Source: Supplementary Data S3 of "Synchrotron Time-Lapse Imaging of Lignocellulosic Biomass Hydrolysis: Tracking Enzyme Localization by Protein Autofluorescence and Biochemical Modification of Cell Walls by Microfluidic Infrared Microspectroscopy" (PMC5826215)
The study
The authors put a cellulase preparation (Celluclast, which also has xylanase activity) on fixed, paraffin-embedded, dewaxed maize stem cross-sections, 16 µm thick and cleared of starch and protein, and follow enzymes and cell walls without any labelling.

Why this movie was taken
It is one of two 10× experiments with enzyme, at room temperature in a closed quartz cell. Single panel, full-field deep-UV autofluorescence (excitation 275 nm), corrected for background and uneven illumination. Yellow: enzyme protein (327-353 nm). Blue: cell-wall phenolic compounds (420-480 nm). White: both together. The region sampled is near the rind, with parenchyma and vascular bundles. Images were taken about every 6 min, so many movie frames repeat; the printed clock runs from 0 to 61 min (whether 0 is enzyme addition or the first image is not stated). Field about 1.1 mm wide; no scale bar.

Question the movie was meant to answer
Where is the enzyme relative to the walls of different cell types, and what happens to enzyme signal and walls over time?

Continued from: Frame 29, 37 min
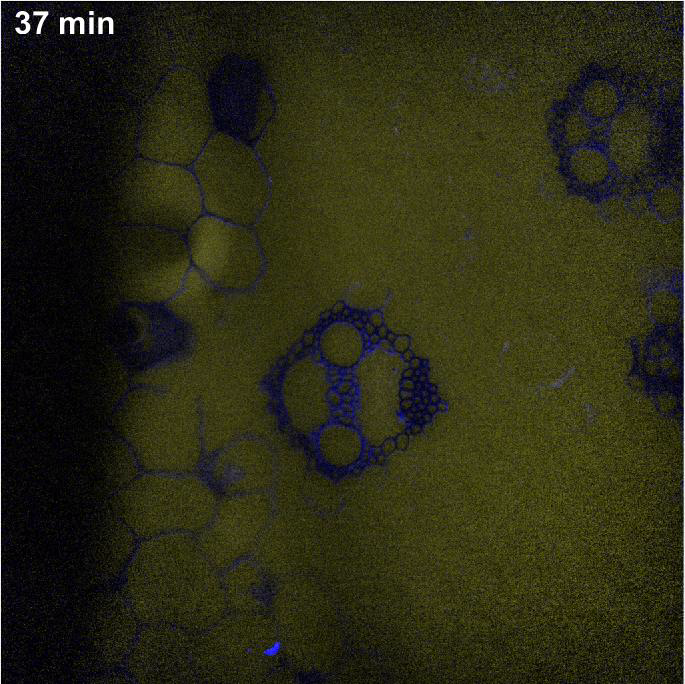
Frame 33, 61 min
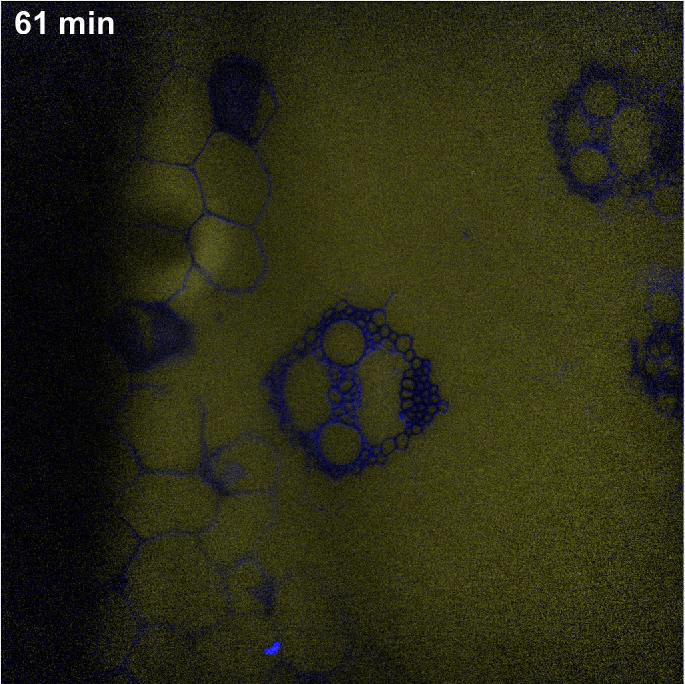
Hydrolysis has again run out of accessible wall, and the hollowed central bundle now changes more by bending than by erosion. With phloem and lacuna lining gone, its lignified cells form an open frame. The metaxylem vessel on the side of the surviving wall thread creeps about 2-3 µm between 43 and 61 min, partly toward the fibre cap and partly away from its partner, while the cap holds still and the partner moves little. The shift is small, but probably reflects slow relaxation without soft-tissue support.

Most rindward scraps clear by 43 min, but a compact phenolic speck between the central bundle and the upper rindward bundle remains through 61. It outlasts the curved smear between the bundles, and is probably resistant wall residue, although a contaminant is possible. Neither it nor the frame gains a visible protein coat, although protein stays diffuse around both.

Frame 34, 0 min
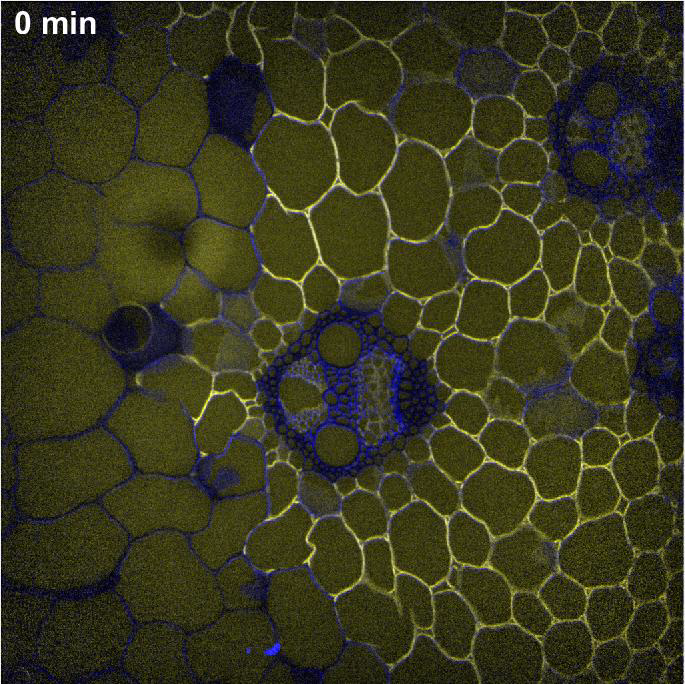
The walls are whole again only because the movie has restarted, but setting this state against the end shows that digestion also lets the survivors move and relax. Pith-side cells above the lower air pocket end about 8 µm nearer the rind, the central bundle's vessels about 6 µm and its fibre cap about 3 µm, while the rindward bundles end slightly nearer the pith. A bright particle near the pith-side cells stays put, and no uniform drift would give such a gradient, so the surviving tissue closes in on the space where the coated parenchyma stood. That parenchyma probably held the section stretched, although tilting of released tissue could mimic part of the shift.

The lower of the two closed pith-side cells above that pocket begins as a polygon, its corners pinned where coated neighbours and a small cell with a probable end wall join it. By 61 min those neighbours are gone, and its free corners have drawn in to leave a smooth arc, while its junctions with surviving pith cells stay angular. Dead cells have no turgor, so this is probably elastic recoil of a wall no longer pulled at its corners.

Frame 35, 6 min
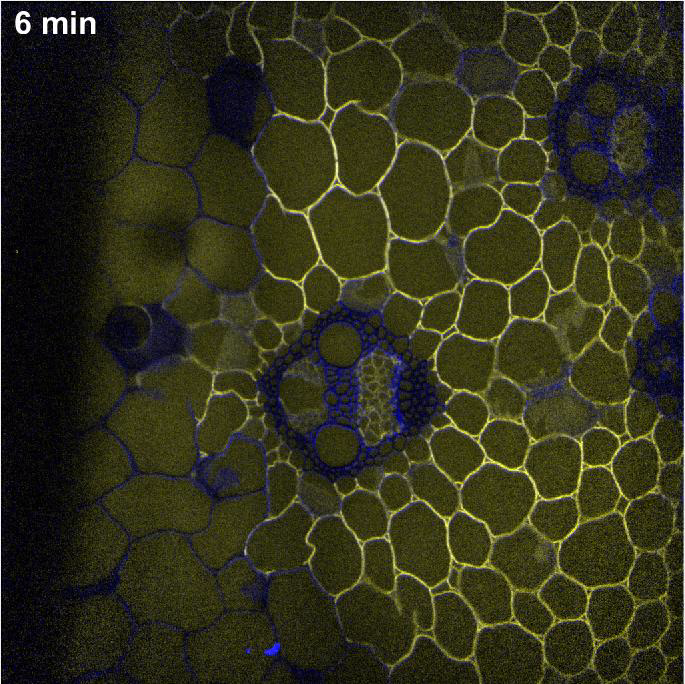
The enzyme is loading tissue by tissue rather than spreading through the section as an advancing front. In this replay of the first six minutes, both visible phloem strands become protein-rich meshes, yet the border between coated and mainly phenolic parenchyma hardly moves toward the pith. Low-binding walls well inside the illuminated area still gain no clear coat, although protein surrounds them and six minutes is enough to load tightly packed phloem. Slow delivery is therefore an unlikely cause; their own chemistry or porosity probably limits binding, as would be expected if the border marks the edge of the poorly lignified parenchyma ring known from maize internodes [PMC6667141], although dimming could hide a weak gain.

Beside the central bundle, coated walls bordering the pith roughly hold their protein signal relative to their dimming lumens, whereas most rindward walls gain. They may have reached their binding limit sooner, or binding and release may already balance there.

The protein-rimmed sphere keeps its size, so a trapped bubble is not yet visibly shrinking. Its rim is probably enzyme adsorbed at the air-water interface, as many proteins do, rather than enzyme bound to cellulose.

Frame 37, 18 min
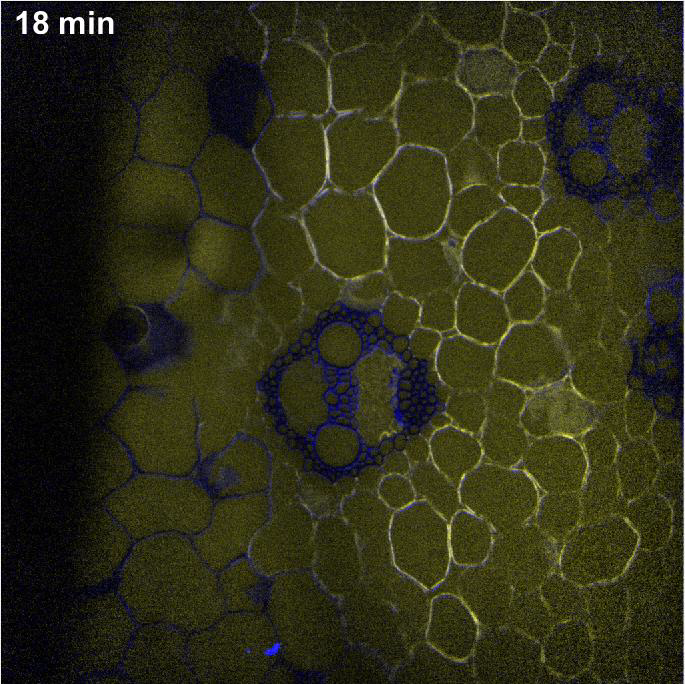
The enzyme is reaching the slow-loading end walls while it dismantles the side walls around them. The strongly phenolic patch near the upper rindward bundle, nearly unchanged at 6 min, gains protein by 18, so it loads late rather than not at all. Rindward of the central bundle, a similar patch keeps a phenolic band along its edge through 12 min. By 18 min the band is nearly gone and the patch is protein-rich but uneven, with a darker rounded area that may be early thinning or a tilted wall. Phenolics, perhaps ferulates rather than dense lignin, may delay binding without preventing it.

Walls also relax before they rupture. Between the bundles, a large cell's inwardly kinked upper wall becomes smoothly convex by 18 min while its outline stays nearly continuous. In this cell, elastic release as neighbours weaken explains the change better than removal of the kink.

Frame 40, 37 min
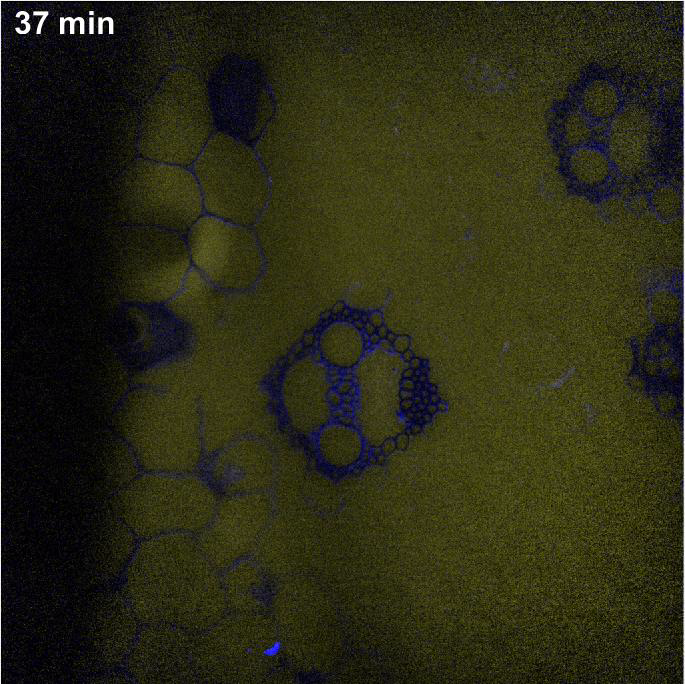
The enzyme consumes the parenchyma's side walls and cell corners at about the same pace. Bright pieces remain at some junctions between the bundles at 24 min, but across the tissue the enzyme coat falls by the same fraction near corners and far from them, with at most a slight excess of phenolic signal left near corners. Corners contain several cells' wall layers and middle lamella, so they stand out without being clearly harder to digest. Scraps at 31 min are mainly phenolic, and several lie along former sides; the last curved scrap is one of these.

The compact speck is an exception. It was already a phenolic spot in a corner patch at 18 min, and it can be followed to 37, shifting roughly 20-25 µm rindward after 24. Some resistant residue therefore survives and moves once its walls are gone.

In the lower protein-poor pocket the protein-rimmed sphere shrinks by 31 min and is only a curved band of protein by 37, as expected if a trapped bubble dissolves into the surrounding liquid. That supports trapped air there and an interface, not a wall, as the rim's binding site.

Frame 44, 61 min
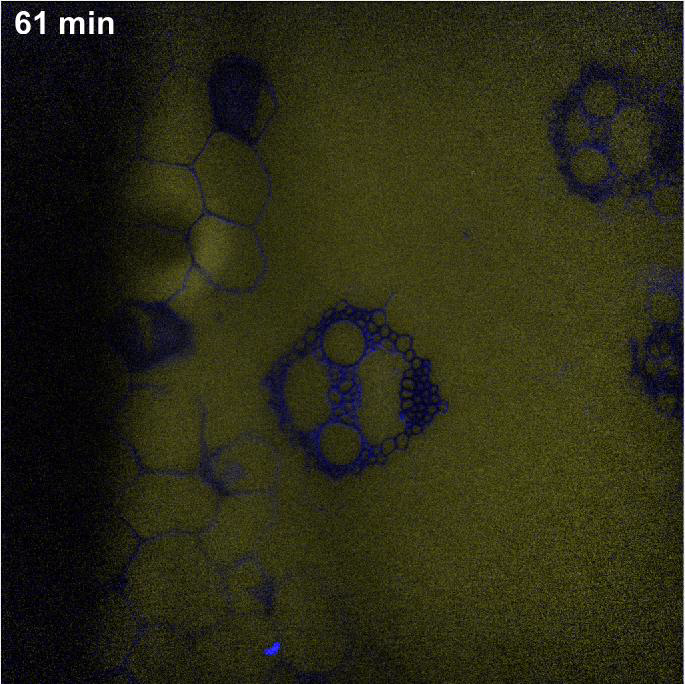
The enzyme finishes off most of the remaining scraps, so they were mostly slower to digest rather than resistant. Most of them, along with the probable end-wall patch near the upper rindward bundle, clear by 43 min. The compact phenolic speck remains and now nearly holds its place, so its earlier shift has stopped.

Loss follows two rates: coated parenchyma fell apart within about two imaging steps, whereas the closed pith-side cells beside the cleared area change little over four. Such slowing is common in lignocellulose hydrolysis, and here it probably reflects the disappearance of easily digested walls, since protein still surrounds the survivors.

Inside the central bundle, a small phenolic remnant in the phloem cavity near the fibre cap fades from about 49 min, probably a last scrap of the phenolic fringe dissolving or drifting away, while the lignified walls around it persist.

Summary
Maize cell walls, dead and cleared of starch and protein, act here as a substrate for cellulase and xylanase, which must bind before cutting cellulose and xylan. At 0 min, enzyme already coats most parenchyma walls toward the rind and around the central bundle. Pith-side parenchyma, fibres and xylem vessels remain mainly phenolic, although protein fills their lumens. By 6 min the phloem has loaded enzyme and rindward parenchyma walls have gained nearly a fifth more, while the protoxylem lacuna lining already loses phenolic signal. Between 12 and 18 min the phloem clears and many coated parenchyma walls dim, thin and rupture; about two-fifths of the coat remains at 18 min, a tenth at 24, and almost none at 31. Enzyme leaves the walls before their phenolics, so the last scraps are mainly phenolic. From 43 to 61 min little changes: diffuse protein remains around a hollow, lignified bundle frame and a strip of pith-side cells. Access and binding probably set the order of loss, with lignin and other phenolics limiting attack. Some late-loading end walls last longer, and surviving tissue shifts toward the cleared space as its support disappears.

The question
The movie answers this partly. It is clear on tissue-level location and outcome: enzyme coats rindward parenchyma at 0 min, joins phloem by 6 min, and both tissues are dismantled, phloem by 18 min and parenchyma mainly between 12 and 31. Fibres and vessels never gain a visible coat and persist to 61 min, the sheath flanks keeping the same cells throughout. As walls vanish, their enzyme signal becomes diffuse. The second 10× field with enzyme in the same study shows the same sequence. The link between binding and loss is imperfect: some low-binding cells disappear, and among coated walls the starting coat does not predict which fail first. There is no no-enzyme control here, so bleaching, defocus and detachment cannot be fully separated from hydrolysis, although miscanthus sections imaged in buffer by a similar method showed no fluorescence change [PMC5736606]. Fluorescence also cannot show enzyme activity, and the deepest pith cells become too dark to judge.

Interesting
First, parenchyma divides sharply into coated and mainly phenolic cells, and some pith-side cells keep closed outlines at 61 min after their coated neighbours vanish. The coated zone probably matches the poorly lignified parenchyma ring described between the lignified rind and pith of maize internodes [PMC6667141]; each cell's own wall layer may set its accessibility. The contrast is clear; the cause is uncertain. Lignin staining of a neighbouring section, or infrared or Raman mapping of the boundary before enzyme, plus mild delignification, would test it.

Second, the survivors close in on the cleared zone: pith-side cells move about 8 µm and the central bundle's vessels about 6 µm toward the rind, while a fixed particle stays still. Kinked walls straighten by 18 min and one pith-side cell's freed corners smooth into an arc. This suggests the section stores elastic stress that digestion releases. I am moderately confident, and small shifts toward the gap also occur in the second field; tilting could contribute. Three-dimensional imaging with inactivated enzyme as a control, or laser-cutting neighbouring walls without enzyme, would separate these explanations.

Third, thin-walled tissues differ in timing: the lacuna lining loses phenolic signal by 6 min and its outlines by 12, while phloem is still loading at 6 and some end walls load by 18. Accessibility may depend on tissue openness and wall orientation. The order is fairly secure, the mechanism speculative. Fluorescent inactive cellulases, imaged faster and in depth, could measure penetration.

